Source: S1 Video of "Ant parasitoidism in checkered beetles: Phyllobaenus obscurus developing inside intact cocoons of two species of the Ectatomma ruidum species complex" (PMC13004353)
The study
The authors excavated colonies of ants of the Ectatomma ruidum species complex in coastal Oaxaca, Mexico, and examined adults, larvae and cocoons for associated organisms. In the 2015 campaign, cocoons from each colony were kept in Petri dishes for a couple of weeks, watched, and later inspected and dissected under a stereomicroscope.

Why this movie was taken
It documents a live larva of the checkered beetle Phyllobaenus obscurus (Cleridae) obtained from the isolated cocoons of an E. ruidum sp. 3 colony from Yerba Santa. The larva is the pink to red object; the papery brown object is ant cocoon. Wild-collected animals, no treatment, no stain or fluorescent marker: colours are natural under ordinary lighting. Single view, 320 by 240 pixels, 274 frames. No clock or scale bar is visible in the first and last frames, and the frame interval and magnification are not stated. For size, adult beetles of this species are 2-5 mm long and the ants 8-9 mm.

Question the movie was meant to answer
What does the larva look like, and what, if anything, does it do in relation to the cocoon and the surrounding surface?

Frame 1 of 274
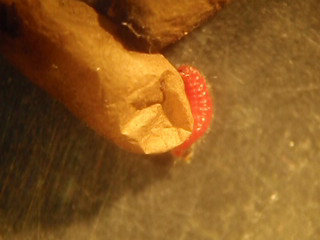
The system is a beetle larva living beside the brood of its ant host. *Ectatomma* larvae spin a closed silk cocoon and pupate inside it, so each cocoon is a tough, papery case around an immobile pupa rich in protein and fat. Checkered beetle larvae are, in other species, mostly mobile predators that use a hardened head, biting mandibles and three pairs of short legs to reach concealed insect prey. A larva from isolated cocoons could therefore be a brood predator, a scavenger or a lodger using the case as shelter. The movie can test only how it moves and whether it probes, enters or leaves the cocoon.

At the start, the larva lies outside, curved closely around the end of one cocoon, which hides part of its body. Its plump, strongly pigmented trunk is ringed by closely spaced folds, suggesting a soft, extensible cuticle and a well-fed or contracted animal; a faint fringe is probably setae. A small pale structure at one tip could be an appendage or debris, so I cannot yet tell head from tail. The adjacent cocoon wall is creased and caved in, perhaps because it is empty or was handled; no feeding or entry hole is evident.

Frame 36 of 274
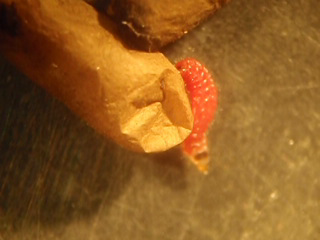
The larva is alive and is reaching out from the cocoon with what is probably its head end. The small pale structure I could not place earlier belongs to the body. It is a narrow tip with a dark plate behind an amber point, best read as the hardened pronotal shield and head capsule, although clerid larvae can also carry a hardened plate at the tail.

This end first bends outward, away from the cocoon, then swings back and extends over the open surface. As it does so, the front of the trunk narrows and its folds spread apart, while the broad rear stays curved against the cocoon. Soft-bodied larvae typically do this by contracting body-wall muscles around pressurised haemolymph, so the folds act as spare cuticle. The sweep may be searching, or a response to light or handling. The larva has not visibly bitten or entered the cocoon, and no legs can be made out.

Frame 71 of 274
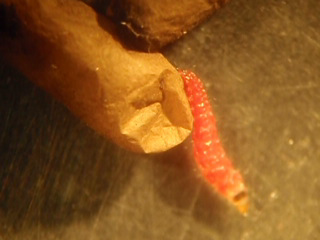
The larva is now crawling out from beside the cocoon, leading with the shielded amber end, which strengthens the reading of that end as the head. Its trunk straightens from a tight curve into a long, slimmer cylinder. The front advances quickly at first and then slows, while the rear shifts only slightly and stays against the cocoon wall. The larva therefore gains reach mainly by uncurling and lengthening, probably with its hind end as an anchor as haemolymph and body-wall muscle push the front forward.

As it advances, the head repeatedly swings from side to side. This looks like sampling of the surface by touch or smell, although escape from light or handling is also possible. Fine setae now stand out along the flanks and could serve as touch sensors. Small pale bumps behind the shield may be thoracic legs, but I cannot see them stepping. The larva is directing its head away from the cocoon, with no visible biting or entry.

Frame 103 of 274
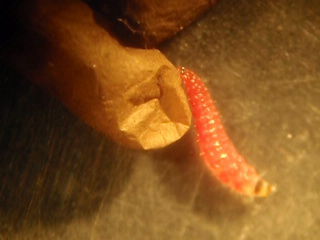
The larva has largely stopped gaining ground and is turning its front end from a fixed rear. The head first dips back toward the cocoon side, then swings outward, holds a similar heading with only slight advance, and finally bends further away. The hind end stays beside the cocoon throughout, which supports the anchor idea, though what grips the surface is hidden.

The bend is concentrated behind the shield and in the front third of the trunk, as expected if muscles shorten one flank while pressurised haemolymph keeps the body firm. The pale tip ahead of the amber head is probably mouthparts or antennae, well placed to sample the surface. By the end, fine pale projections flank the thorax. They are probably legs, but setae are possible and no stepping cycle is clear. This pause and reorientation fits searching better than steady flight, without excluding disturbance. The larva still shows no feeding on or entry into the cocoon.

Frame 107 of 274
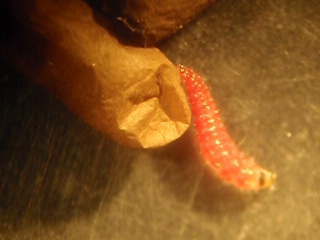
The larva continues the same outward turn, now with a small, quick movement confined to its front end. The head and thorax swing further from the cocoon side, mostly early in the interval, then nearly hold, while the rear stays against the cocoon wall. The front gains almost no ground, so this is steering or sampling rather than a crawling step. Longitudinal muscles on the inside of the bend, the flank facing away from the cocoon, are probably shortening against pressurised haemolymph.

The amber head also looks shorter ahead of the dark shield, probably because it has tilted or partly drawn back. This suggests that the head moves on a flexible neck, separately from the trunk bend.

The pale projection beside the shield is lost from view almost at once, as a leg swinging under the body would be, though a changed viewing angle could also hide it. Another fine projection shows further back on the flank, more likely a long seta. The larva makes no contact between mouthparts and cocoon.

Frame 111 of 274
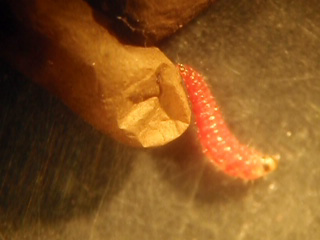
The larva keeps turning its front end away from the cocoon, swinging it faster in the second half of the interval while the rear stays beside the cocoon wall. The thorax and front of the abdomen bend into a tighter curve with hardly any forward gain, so the larva is still steering or searching. Its muscles are probably shortening the flank facing away from the cocoon while pressurised haemolymph keeps the trunk firm.

The dark shield changes from a crosswise bar to a compact spot nearer the outer side of the bend, and it does so within one or two frames, as a bright reflection comes to lie over the plate's inner half. The plate itself has therefore probably not moved that far; a slight tilt or roll of the prothorax would be enough to throw the light off its smooth, hardened cuticle. A pale point stays at the leading tip throughout, consistent with mouthparts or an antenna. Short projections now show along the convex side of the thorax and could be legs or setae; none makes a clear step. The larva does not touch the cocoon with its head.

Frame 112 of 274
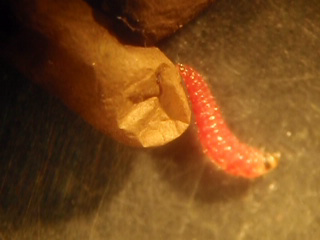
The larva carries on the same turn, with its head and thorax swinging slightly further outward in this single frame step. The rear and most of the abdomen hold still beside the cocoon, so the motion still comes from the front segments, probably from continued shortening of the flank on the inside of the bend. The dark spot and the pale leading tip shift together by a similar small amount. The head and prothorax are therefore moving as one unit here, with no clear sign of further roll, neck extension or mouthpart movement.

The short projections on the convex side of the thorax are no longer distinct, while a pale one beside the head on the inner side is a little clearer. Legs changing position could do this, but so could motion blur in fine setae, so it is not evidence of a step. The larva's head remains clear of the cocoon.

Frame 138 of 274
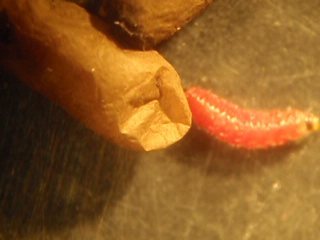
The larva releases its rear hold and draws its hind body forward, the first clear shift of the anchor. Until late in the interval the tail stays put while the front straightens outward in short advances and the head tip alternates between bending aside and pointing ahead, which suggests continued sampling of the surface. The hind end then slides along the cocoon wall, and the trunk becomes shorter, thicker and less curved. This fits a crawling cycle: the front reaches and grips, probably by the legs, then body-wall muscles shorten the trunk and pull up the rear. Part of the tail may be hidden behind the cocoon, which would exaggerate the shortening.

The rows of folds come to form a lengthwise line of highlights that shifts across the back, so the trunk is probably also rolling. Long, fine projections on the mid-abdomen, well behind the thorax, are best read as setae. The head is directed away from the cocoon, with no biting or entry.

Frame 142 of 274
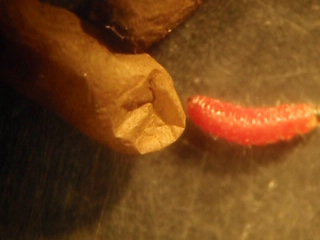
The larva completes its withdrawal from the cocoon, drawing its tail clear of the wall while the head end keeps advancing over the open surface. Measured against the cocoon, because the whole view shifts, the hind end slips along the wall at first and a gap opens only at the end. The tail is therefore not lastingly fixed to the silk, and any anchor there was a temporary grip. The trunk straightens slightly without obvious further shortening, so front and rear are now travelling together, probably on thoracic legs hidden beneath the body plus waves of body-wall contraction.

The exposed tail is blunt and carries a small dark mark. Clerid larvae commonly have a hardened plate there, often with paired projections, but I cannot resolve its form. It becomes distinct as the tail leaves the wall, so part of the tail may have been hidden before, making the earlier shortening partly concealment; a tail tip that had been tucked in, or the body's roll, would explain it as well. The head is passing out of view, away from the cocoon, and the wall the larva has left shows no clear opening.

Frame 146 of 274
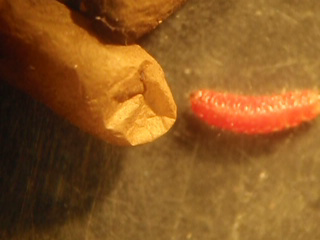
The larva is now crawling freely over the open surface, with its whole visible body moving away from the cocoon. Measured against the cocoon, which stays still relative to the surface marks while the view shifts, the tail gap widens in every frame, fastest early and then slightly slower. The visible trunk keeps nearly the same length and gentle curve, and the front moves ahead by a similar amount. This supports the earlier reading that front and rear travel together, rather than reach and pull in turn. The thoracic legs probably provide the pull, helped by small body-wall contractions, but the underside is hidden and the head has left the view.

The tail neither drags the cocoon nor trails a visible thread, further evidence that any hold was temporary. A faint pale fringe beyond its dark mark is probably setae. The larva is leaving the cocoon without feeding on it, though whether it is searching or fleeing light remains open.

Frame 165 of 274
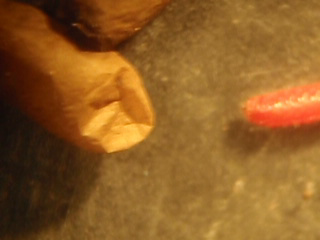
The larva keeps crawling away from the cocoon without stopping, covering about half a body length. Measured from the cocoon's dented end, the tail gap widens throughout, but in two gentle surges, with the pace falling to somewhat more than half of its peak between them. Folds on the hind trunk keep almost the same distance from the tail, so the visible rear is not being stretched and pulled up in turn. If the tail still acted as an anchor, its end should pause while the front reached ahead. Its continuous advance therefore strengthens the view that the earlier hold belonged to the departure from the cocoon, and that the thoracic legs now probably pull the trunk along. They remain out of sight, and the surges could be leg steps or small contraction waves further forward.

The visible hind body straightens and its heading tilts slightly, so the larva has lost the curve it held around the cocoon. The tail's shadow lies apart from it, hinting that the hind end is carried off the surface, although a clear dish floor could give the same offset.

The cocoon stays put and keeps its folds; its late softening is focus and view shift. The larva shows no return to it, which fits searching or escape.

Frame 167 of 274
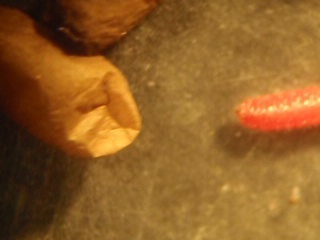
The larva is still crawling away from the cocoon, and the pattern of travel has not visibly changed. Against the cocoon and surface marks, which shift together as the view moves, its tail gains a little ground over this short step, about one twenty-fifth of a body length. Motion blur at both ends of the step makes it impossible to say how evenly, so it adds nothing on leg steps or contraction waves, and the legs and head remain out of sight.

A moment of sharper focus shows that the folds along its back are regularly repeated, with fine, long projections standing off the flank. These are best read as setae, in keeping with the earlier view of a flexible, touch-sensitive cuticle, and the small dark mark at the tail persists. The same sharpness resolves the silk texture at the cocoon's dented end. The silk there is creased but shows no large opening, so there is still no evidence that the larva bored through that face; small tears within the creases and the hidden sides remain untested.

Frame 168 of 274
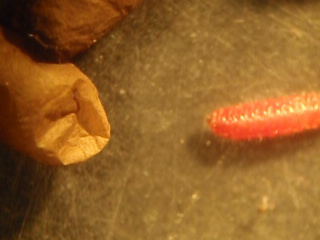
The larva makes almost no measurable progress in this single frame step. The cocoon, surface marks and larva shift together with the view, leaving the gap between tail and cocoon nearly unchanged, so this neither adds to nor weakens the case for steady, leg-driven crawling. The head and legs remain out of sight.

Sharper focus helps more with anatomy. The larva's back carries closely repeated ridges, each catching light, as expected of soft cuticle folded between muscle attachments, which lets the trunk shorten, stretch and bend. Its blunt tail still bears the small dark mark, probably a hardened plate, but paired projections cannot be resolved.

The cocoon's dented end shows a narrow dark line with a tiny dark spot deep in one crease. This is probably shadow in folded silk, but a small tear is possible. Nothing links the mark to the larva's feeding.

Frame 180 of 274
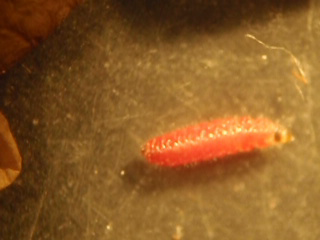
The larva keeps crawling head-first over the open surface, and its whole body is back in view as the view follows it. The amber head and dark shield lead the steady advance, which strongly supports the earlier head identification. Measured against the cocoon and a fixed surface speck, the tail gains about one-sixth of a body length with no clear halt. Both ends are visible together only in the last few frames, too few to judge overall length, but folds on the hind trunk keep roughly the same spacing throughout. Thoracic legs hidden beneath it therefore probably do most of the pulling, with any contraction waves small.

The larva is spindle-shaped, broadest at mid-abdomen and tapering to a paler thorax. Setae fringe its soft, folded trunk, while the hardened cuticle seems confined to the ends. By the end the shield is a compact dark spot beside a bright reflection, so part of the plate is probably lost in glare, with or without a slight roll of the front.

The larva has not touched the nearby fibre or turned back to the cocoon. Searching and escape both remain possible.

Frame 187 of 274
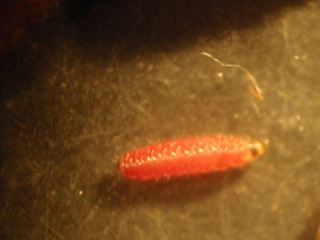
The larva is still crawling away from the cocoon it left, and late in the interval it steers its head to one side. Measured against a fixed surface speck and the fibre, the tail gains about one-eighth of a body length without a pause, somewhat faster in the middle than toward the end. Trunk length changes little, consistent with thoracic legs pulling a body kept firm by haemolymph pressure, although the hind folds begin to draw closer in the last frames. No stepping is visible.

The amber head first points nearly straight ahead, then swings toward the fibre's side while the abdomen keeps its heading. The bend lies around the dark shield, so muscles of the neck and prothorax are probably shortening on that flank. This resembles the earlier side-to-side sampling, now combined with forward travel, and may begin a change of course. A pale patch beside the shield could be prothoracic cuticle or a leg.

The larva touches neither the fibre nor the brown edge newly in view, possibly another cocoon. Its head is turned away from that edge, so this swing gives no evidence of attraction.

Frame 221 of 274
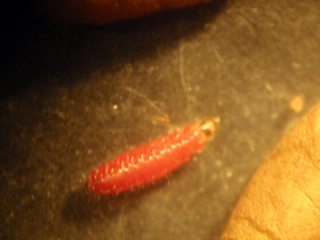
The larva changes from smooth travel to rhythmic, stepwise crawling and completes the turn hinted at before. The head swings toward the fibre's side first and the abdomen swings into line behind it, so the front steers and the trunk follows. Against the surface speck, the tail gains about half a body length in two surges about 14 frames apart, and it nearly stalls after each. With each surge the trunk shortens by an eighth to a sixth, chiefly in its hind third, and mid-trunk shortens two or three frames after the rear. This is a contraction wave running from tail to head, as in crawling fly larvae (PMC9199175), and it is too far back to be an effect of the thoracic bend. Body-wall muscles therefore now contribute plainly, alongside the hidden thoracic legs.

During each stall the tail tip stands out as a blunt point with its dark mark, and during each surge it is tucked in. Flour-beetle larvae plant a terminal abdominal structure in this way for stability and push (PMC12045640), so the tail is probably gripping the surface, though contact cannot be seen.

As the thorax passes, the fibre shifts and its attached flake rotates, so the larva is probably dragging or pushing it with setae, a leg or its flank. The head moves past, then eases back outward, with no visible grasp or feeding. The brown edge proves to be another cocoon, which the larva has not touched.

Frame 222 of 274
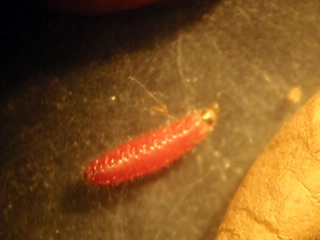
The larva makes a small steering movement with its head and thorax while the rest of its body stays put. Against the fixed surface speck, the tail gains essentially nothing, whereas the amber head tips slightly back toward the fibre's side and the front of the thorax edges forward. This falls in the slack phase after a surge, when the tail rests and the trunk is lengthening again. The neck and prothoracic muscles on the fibre's side are probably shortening, as in the earlier sampling swings.

The dark shield shows as dark patches on both sides of a bright glint, as expected of one smooth, hardened plate.

The fibre can be followed from its flake to the thoracic flank, which supports contact there, but the flake does not move with the larva in this step. The head touches neither cocoon.

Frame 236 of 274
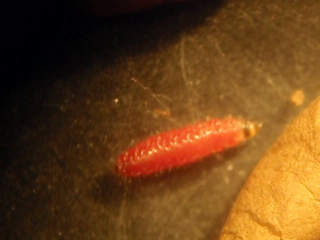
The larva turns toward the nearby cocoon and advances by one more full crawling cycle, with the same 14-frame spacing as the two before. Against the surface speck, the head swings toward the cocoon side while the tail draws forward quickly and the trunk shortens by about a sixth. Most of that shortening lies in the hind third, where the tail tip tucks in; mid-trunk follows a few frames later. Next the tail slows to about a third of its peak pace and the front extends again, restoring the length as the head eases partly back outward. Body-wall muscles probably shorten the trunk in a wave from the rear, then haemolymph pressure helps lengthen the front while hidden legs grip.

The tail gains about one-fifth of a body length, and the abdomen follows the new heading, so the head again steers. The fibre and flake stay in place as the flank slides by, suggesting any contact is now weak or lost.

The head closes on the cocoon edge without touching it. Approach alone does not show attraction.

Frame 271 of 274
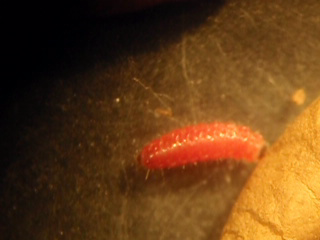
The larva reaches the second cocoon and its crawling rhythm stops there, its first close approach to a cocoon since leaving the other one. One more tail surge comes on time, and most of the tail's gain of about one-sixth of a body length belongs to it. The head arrives at the cocoon edge during that surge. The next two surges, due about 14 and 28 frames later, do not come, and the tail stays almost still while the trunk partly re-lengthens.

The front keeps working instead. The amber head first lies visible against the cocoon's foot. The thorax and shield then flex sharply downward along the wall, through about 50 degrees, and the head passes out of sight. The shield next swings back through most of that angle, and a pale tip shows again briefly. The larva is therefore sweeping its head along the cocoon's base and back, probably by shortening the muscles of first one thoracic flank and then the other.

The head may be touching the silk or tucked beneath the curved wall. Probing, sheltering from light or an attempt to bite would all fit, but the mouthparts are hidden, the cocoon does not shift and no opening is visible. Stopping here weakens simple flight from cocoons without showing predation.

Long setae stand out beside the extended tail tip, as they did in the slack phases of the crawl.

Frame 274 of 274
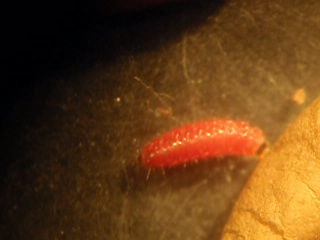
The larva eases its head and thorax a little back along the second cocoon's edge while its tail stays in place. The movement is gradual, begins at once and is slowing by the last frame. The thorax unbends slightly, probably as muscles on the inner side of the curve relax and those on the other flank shorten. With no forward gain, this is local repositioning, consistent with probing along the wall or shifting its footing.

An amber edge shows again beyond the dark shield, so the head had been partly hidden by its angle and the cocoon rim, and had not entered the silk. The mouthparts stay unresolved and the cocoon does not move, so biting is not shown.

The movie ends with the larva still at this cocoon. It therefore documents a mobile, head-steered larva that left one cocoon and came up to another, but it cannot separate prey search from shelter-seeking or chance, and shows no feeding or entry.

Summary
A soft, folded trunk works between two hardened ends: the head with its shield in front and a small dark tail mark behind. Haemolymph pressure probably keeps the trunk firm while body-wall muscles bend, shorten and re-extend it, and hidden thoracic legs probably grip.

The larva starts curled around one ant cocoon (frame 1). It extends its head end outward by frame 36 and uncurls by 71, swinging its head while its rear stays beside the wall. It turns its front end away with little forward gain (103–112), then draws up its hind body (by 138) and clears the cocoon (142). It crawls across the open surface without stopping and with nearly constant hind-trunk length (146–180), partly out of view. From about 187 it steers head first and crawls rhythmically: tail surges come about every 14 frames (near 200, 213, 228 and 242), each with a contraction wave running from tail to head. The head reaches what appears to be a second cocoon near 241, the rhythm stops, and the larva sweeps its head along the cocoon's base and back until the movie ends (274). Times are frame numbers because the interval is unknown.

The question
The movie answers this partly. Appearance is clear in outline: a pink to red, spindle-shaped, closely folded larva with an amber head, dark shield, fine setae and a dark tail mark (frames 111, 180, 187, 274). Mouthparts, legs and the form of the tail plate are not resolved.

Behaviour is clear for movement: the larva leaves one cocoon (36–142), crawls freely and steers with its head (146–236), and stops at another, where its head keeps moving against the base (241–274). Its function is not answered. No biting, feeding, boring or entry is visible, head contact with the silk is uncertain, and a single larva under bright light cannot separate prey search, shelter-seeking, disturbance and chance.

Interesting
1. The larva turns toward the second cocoon after first heading along another course, and its crawling rhythm stops when its head arrives (221–274). The arrest could reflect brood odour, silk, shade or simply an obstacle. Confidence is high for the arrest, low for its cause, with one approach. Offer larvae occupied, empty and solvent-washed cocoons and dummies, in darkness under infrared light, and score stops, head sweeps and biting.

2. The larva uses two crawling modes: smooth, with hind-trunk length nearly constant (146–180), and rhythmic, with the trunk shortening by an eighth to a sixth in each wave (187–244). In the rhythmic mode the tail tip stands out in each slack phase and tucks in at each surge, which resembles the planting of terminal abdominal structures by flour-beetle larvae (PMC12045640). Confidence is high for the rhythm, moderate for tail gripping, low for leg action, because the underside is never seen. Film from below through glass, with a scale and known frame rate, on smooth and rough floors.

3. Long setae project from the flanks and tail, while hardened cuticle seems limited to the ends (138, 180, 209–213, 257–274). Setae might sense touch or keep ants off the soft trunk. Confidence is moderate for the anatomy and low for function. Use electron microscopy to look for sensory sockets, and compare ant responses to intact and trimmed larvae.

